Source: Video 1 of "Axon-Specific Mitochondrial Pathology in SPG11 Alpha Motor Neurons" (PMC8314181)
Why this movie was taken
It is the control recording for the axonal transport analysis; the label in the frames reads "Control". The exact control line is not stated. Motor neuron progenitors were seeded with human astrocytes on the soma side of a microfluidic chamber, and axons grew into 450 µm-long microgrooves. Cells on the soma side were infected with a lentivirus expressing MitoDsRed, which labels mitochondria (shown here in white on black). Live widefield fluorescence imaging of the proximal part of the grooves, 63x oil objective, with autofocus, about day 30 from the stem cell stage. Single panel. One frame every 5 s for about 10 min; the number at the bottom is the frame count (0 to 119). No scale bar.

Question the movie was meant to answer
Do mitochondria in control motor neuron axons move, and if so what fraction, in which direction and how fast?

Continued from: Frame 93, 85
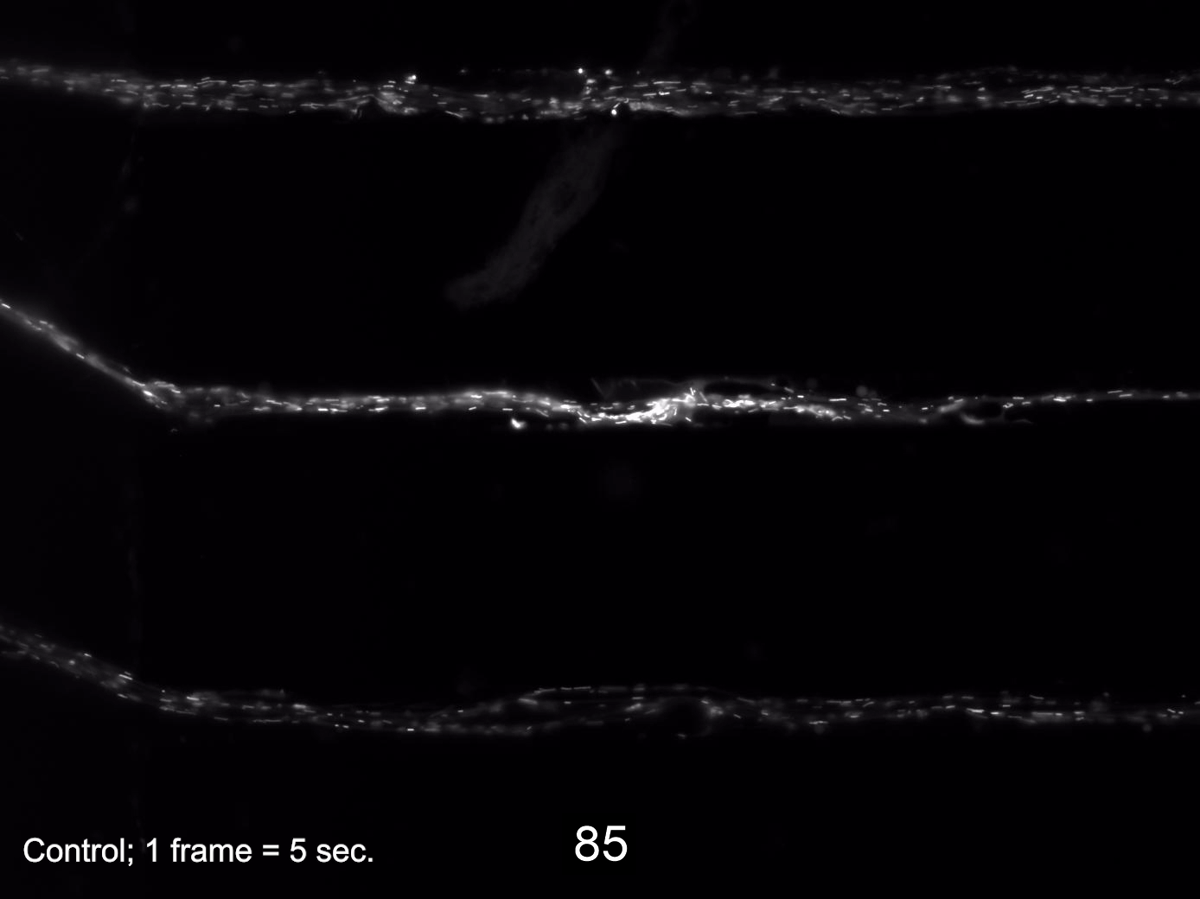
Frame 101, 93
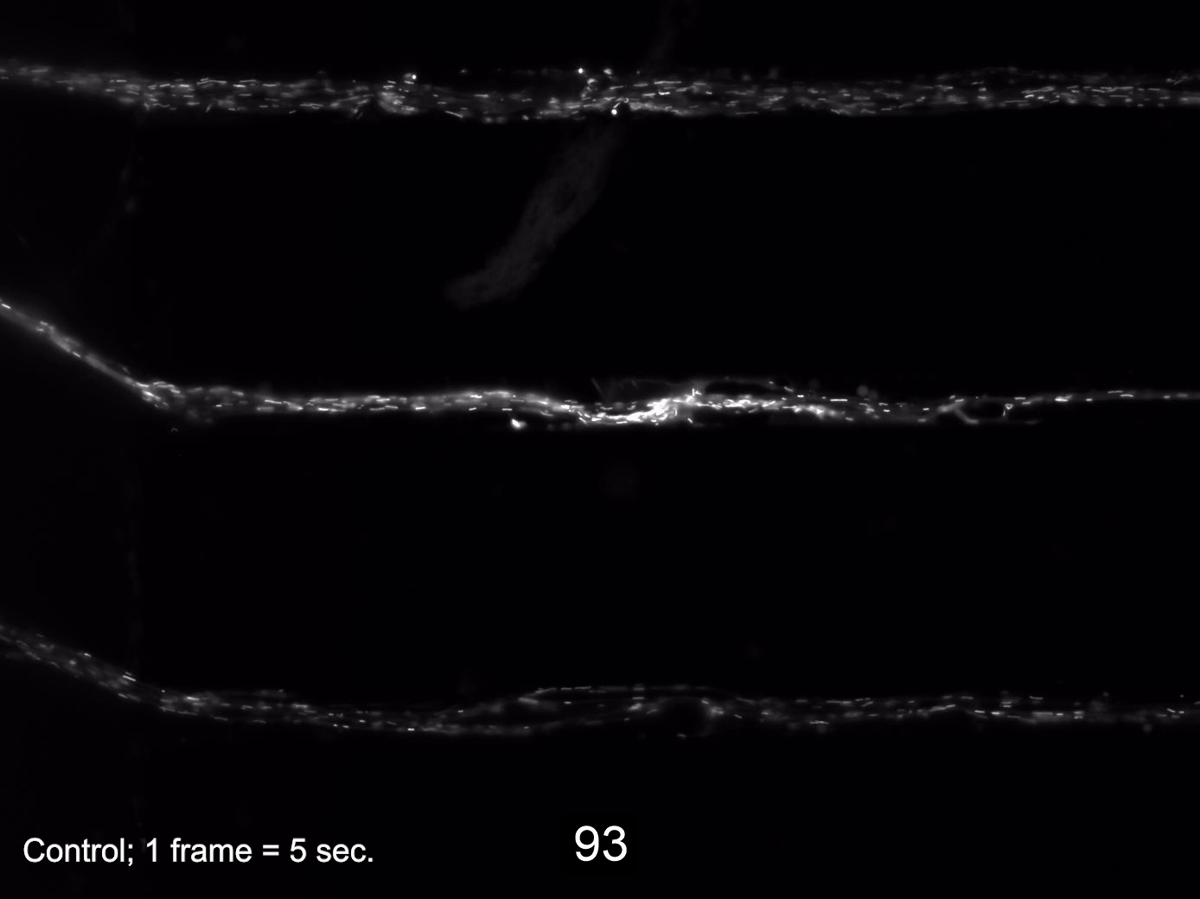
The fast mitochondrion in the lowest bundle keeps running outward, and by clock 93 has crossed about a third of the visible groove without a long stop. The inward rod in the top bundle has meanwhile travelled a comparable distance back by clock 92. Long, nearly uninterrupted runs both ways are what processive kinesin and dynein would give, and they contrast with the docked rods they pass.

At the small loop, a short mitochondrion appears on the stem at the far side at clock 90 and moves toward the junction by clock 93, a local outward arrival. The junction mitochondrion it approaches is a resident that has curled gradually from a hook into a small ring. In other cells, lasso and donut mitochondria are associated with stress [PMC12377718], but one curled organelle here proves nothing about this axon. The lower-arm mitochondrion swings repeatedly between the near side and the floor of the arm within 5 s steps, which looks like back-and-forth sliding or flexing rather than departure.

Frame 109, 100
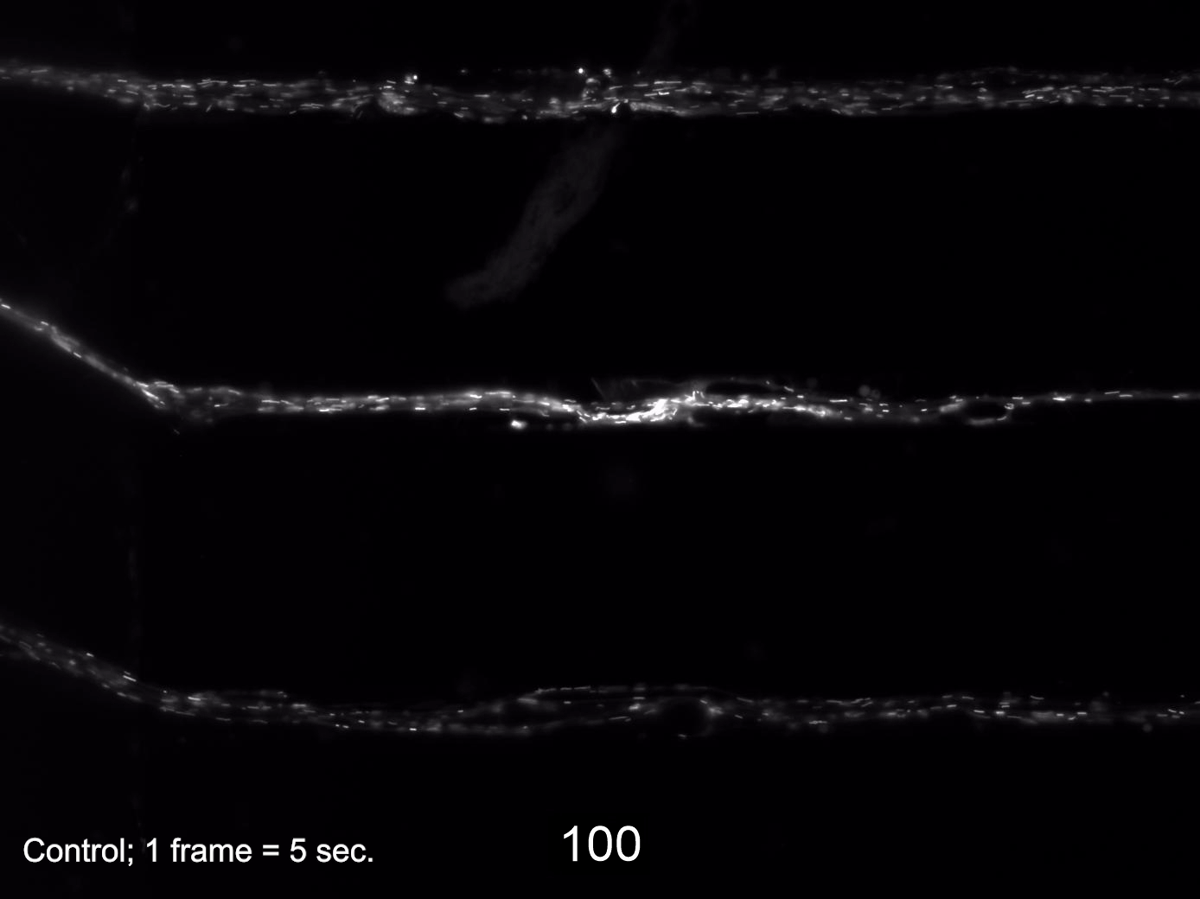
The stem mitochondrion at the small loop merges with the ring-shaped one at the far junction at about clock 94, which completes the local arrival. Between clocks 99 and 100 the lower arm straightens and its resident mitochondrion lies about one rod length farther from the soma, so the branch itself has shifted; a short rod then shows at the far end of that arm. Here the axon's own movement and the organelle's both contribute, and only the rod at the arm's end is a candidate for new transport. A faint mitochondrion also approaches the slanted group from the soma side.

In the lowest bundle, the fast mitochondrion reaches the stretch beneath the single-file strand by clock 98 to 100 and slides under docked rods that do not move. The bright inward-moving rod farther along continues back toward the soma side. The top-bundle landmarks and dense patch hold at 500 s, so the docked pool persists while individual organelles pass through it.

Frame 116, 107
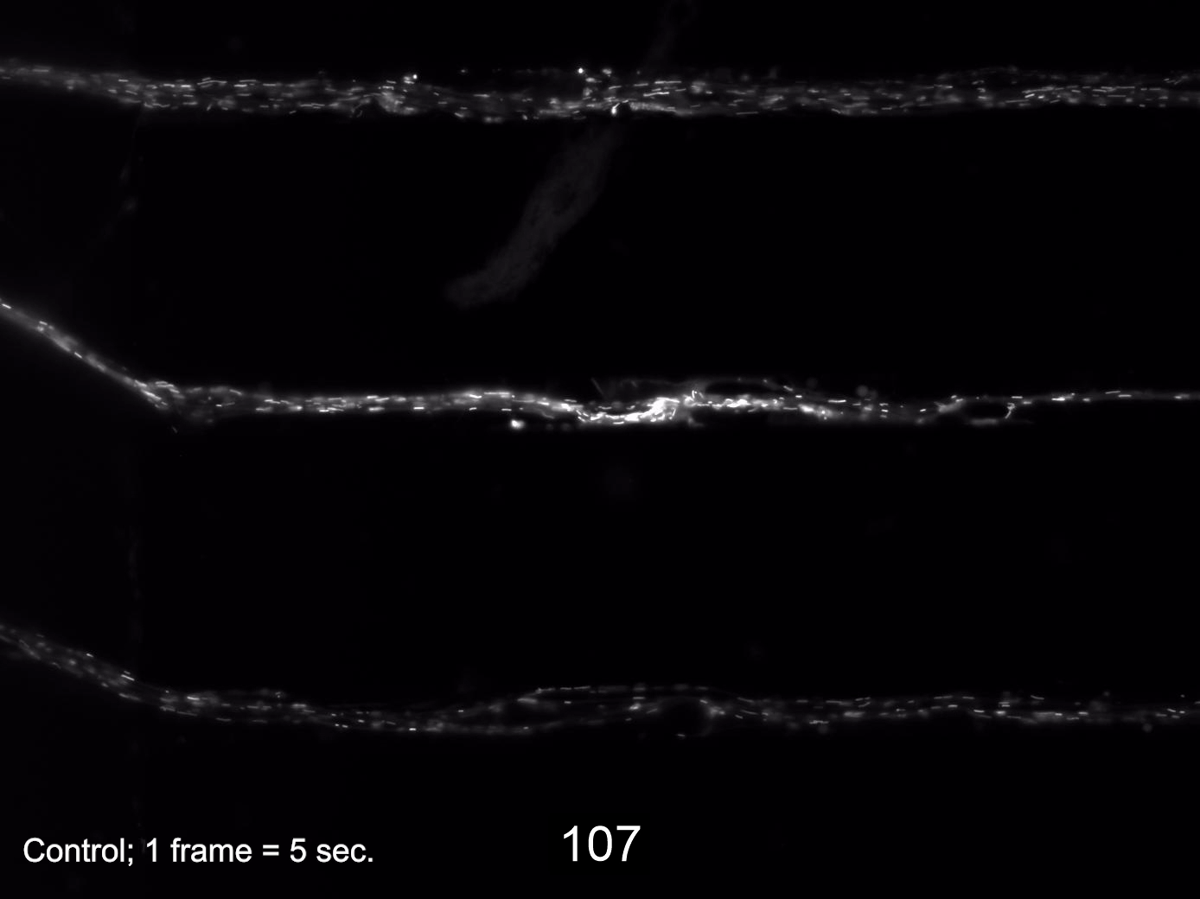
Mitochondria move outward at both the small loop and the lowest bundle. At the loop, the rod at the far end of the lower arm bends into the stem by clock 103 and reaches the junction by clock 105, the third rod to approach the junction from below by this route. It changes shape continuously as it climbs, which a resident organelle drifting in and out of focus would not do. On the near side, a thin mitochondrion slides into the slanted group from the soma side between clocks 102 and 107. Repeated use of one junction suggests a shared path, perhaps the only one through this narrow stretch.

In the lowest bundle, the fast mitochondrion passes beneath the strand and the round gap and moves on. That passage explains why a short rod briefly seems to lie farther out there, so this is clearly anterograde transport. The bright inward rod beyond it keeps heading back. The strand's docked rods, dense patch and compact body hold at 535 s.

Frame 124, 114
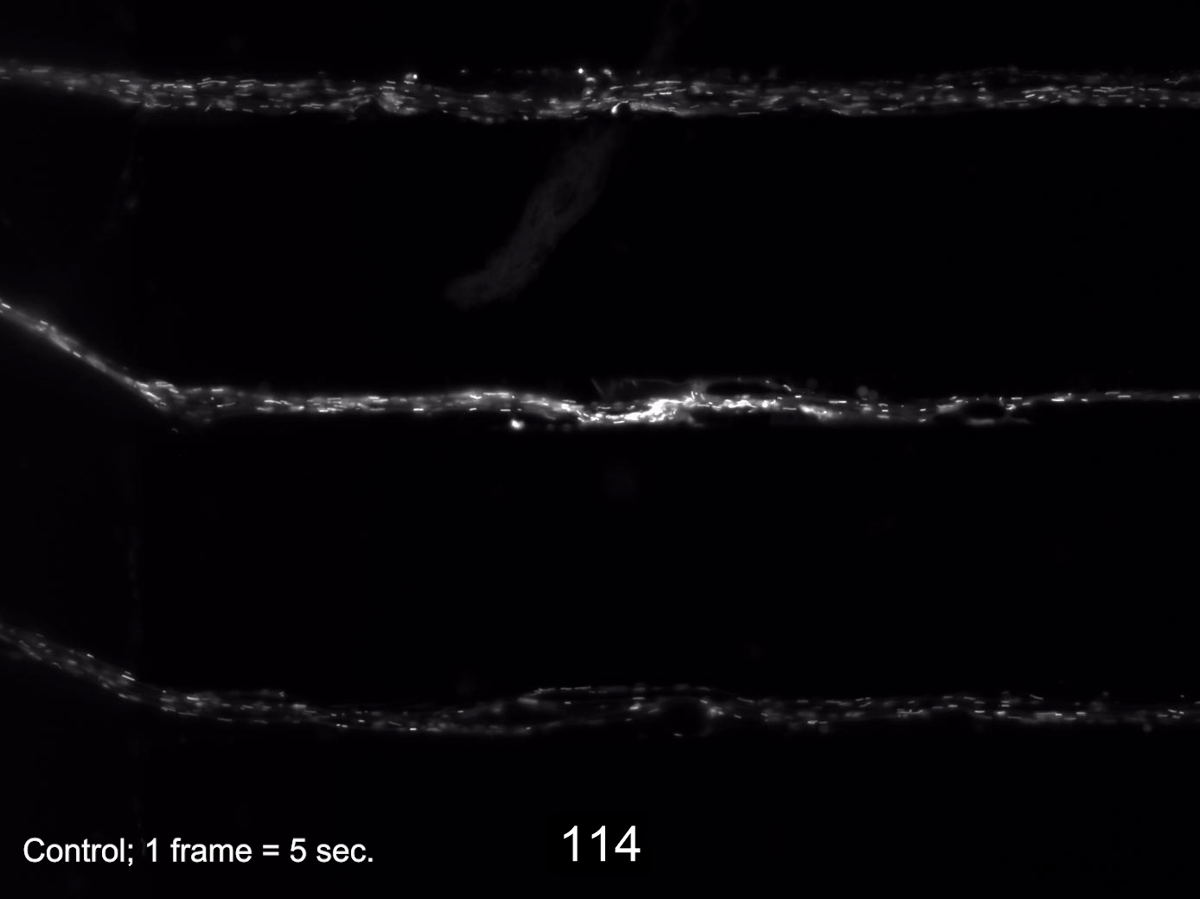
The fast mitochondrion in the lowest bundle continues outward until about clock 113, when it is lost in the crowded far part. In 35 steps it has crossed about two thirds of the visible groove, almost without pause, so a control axon can carry a mitochondrion a long way in under three minutes. In the same stretch the bright inward-moving rod comes the other way and continues toward the soma side; opposite movers pass within one bundle without blocking each other.

At the small loop, the rod on the stem is no longer separate by clock 108, after reaching the ring-shaped junction mitochondrion. From clock 110 a thin, curved mitochondrion stands up from that junction along the upper far rim, perhaps the same one turning into the upper arm. The lower-arm mitochondrion holds. A small, isolated mitochondrion below the round gap shifts slightly toward the probable soma side, by less than its own length, too little to count as retrograde transport. The docked majority persists at 570 s.

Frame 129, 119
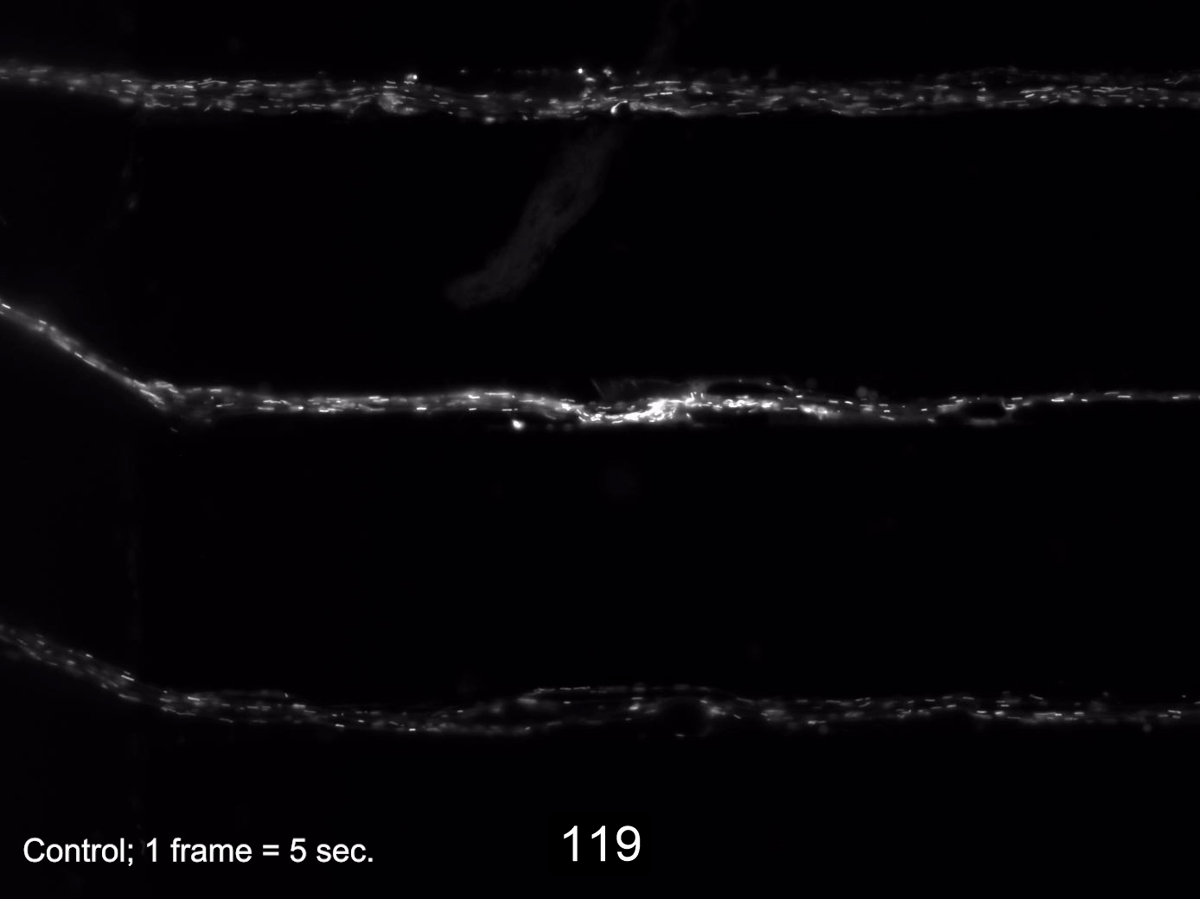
At the end of the recording, 595 s in, these control axons hold a large docked pool crossed by a smaller mobile one. The bright inward rod in the lowest bundle slows at the end of its long return. At the small loop, the thin curved mitochondrion at the junction's upper rim stays and the lower-arm one holds, so no further passage is seen there. The isolated mitochondrion below the round gap slips back by about the distance it had moved, as a tethered organelle might.

Over the whole movie, roughly twenty outward and a dozen inward runs can be followed in the three grooves, many past docked rods. About half to two thirds of mitochondrial positions, corrected for chance matches, are still occupied ten minutes on. The docked pool could supply ATP and buffer calcium locally in the proximal axon, while the mobile minority resupplies distant regions and returns organelles, perhaps for turnover. Crowding means some runs are missed, so these counts are lower limits.

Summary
Human motor axons keep mitochondria along their length to supply ATP and buffer calcium. In other neurons, kinesin-1 carries them outward, dynein brings them back and anchors such as syntaphilin hold many in place.

Here, MitoDsRed shows short rods along three axon bundles that stay well stocked from clock 0 to 119 (595 s). Most are docked at any moment, but a mobile minority runs in both directions throughout. One rod leaves the region past the dense patch and reaches the small loop by clock 19; another crosses the loop's upper arm and travels to the far edge of the view (25 to 61). Others pass along the lower arm to the far junction (65 to 75, 100 to 105). In the lowest bundle, one follows the single-file strand past docked rods (29 to 39), and one crosses about two thirds of the visible groove with hardly a pause (78 to 113). Inward runs include a long one in the top bundle (74 to 92) and a slower, bright one in the lowest (76 to 116). One mitochondrion in the middle bundle shuttles back and forth without progress (from 51). No stretch empties or fills, as two-way traffic through a docked pool would predict.

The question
Yes, mitochondria move, and they move both ways. I can follow about twenty outward and a dozen inward runs, and an automatic count of sloping tracks also finds more outward than inward in each bundle (about 1.3 to 1.8 to one). At any moment movers are a minority: corrected for chance matches, about 90% of rod positions are still occupied 30 s later, and about half to two thirds after ten minutes (fewest in the middle bundle). A true mobile fraction needs single axons, because crowding hides runs and a vacated site can be refilled. There is no scale bar; from the objective and the width of the sharpest rods, most runs average very roughly 0.1-0.6 µm/s and the quickest 0.5-1 µm/s. That is consistent with motor-driven transport, for which human motor neuron studies use cut-offs of 0.1 µm/s [PMC12590865] or 0.3 µm/s [PMC4728333]. "Anterograde" assumes that the end where the bundles bend into the grooves is the soma side. One control movie cannot show how a patient line differs.

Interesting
1. Moving mitochondria pass docked ones on the same strand without displacing them (29 to 39). I am confident of this, but whether the docked ones are tethered is a guess. In human motor neurons, losing syntaphilin raises the moving fraction [PMC12590865]; removing it here should release docked rods if it is their tether.

2. A gap opens between the middle bundle and a thin arching strand just past the dense patch. It is absent at clock 0, visible by about 16 and about twice as long by 80 to 100. Its steady growth suggests axons unzipping from the bundle, with moderate confidence. A membrane label with z-stacks would decide.

3. A mitochondrion at the loop's far junction curls from a rod through a hook (12 to 16) into a small ring (by about 94), while others arrive beside it. Donut mitochondria are associated with stress in other cells [PMC12377718]; here bending against an obstacle is as likely. A membrane-potential dye and a lower-light recording would separate these.

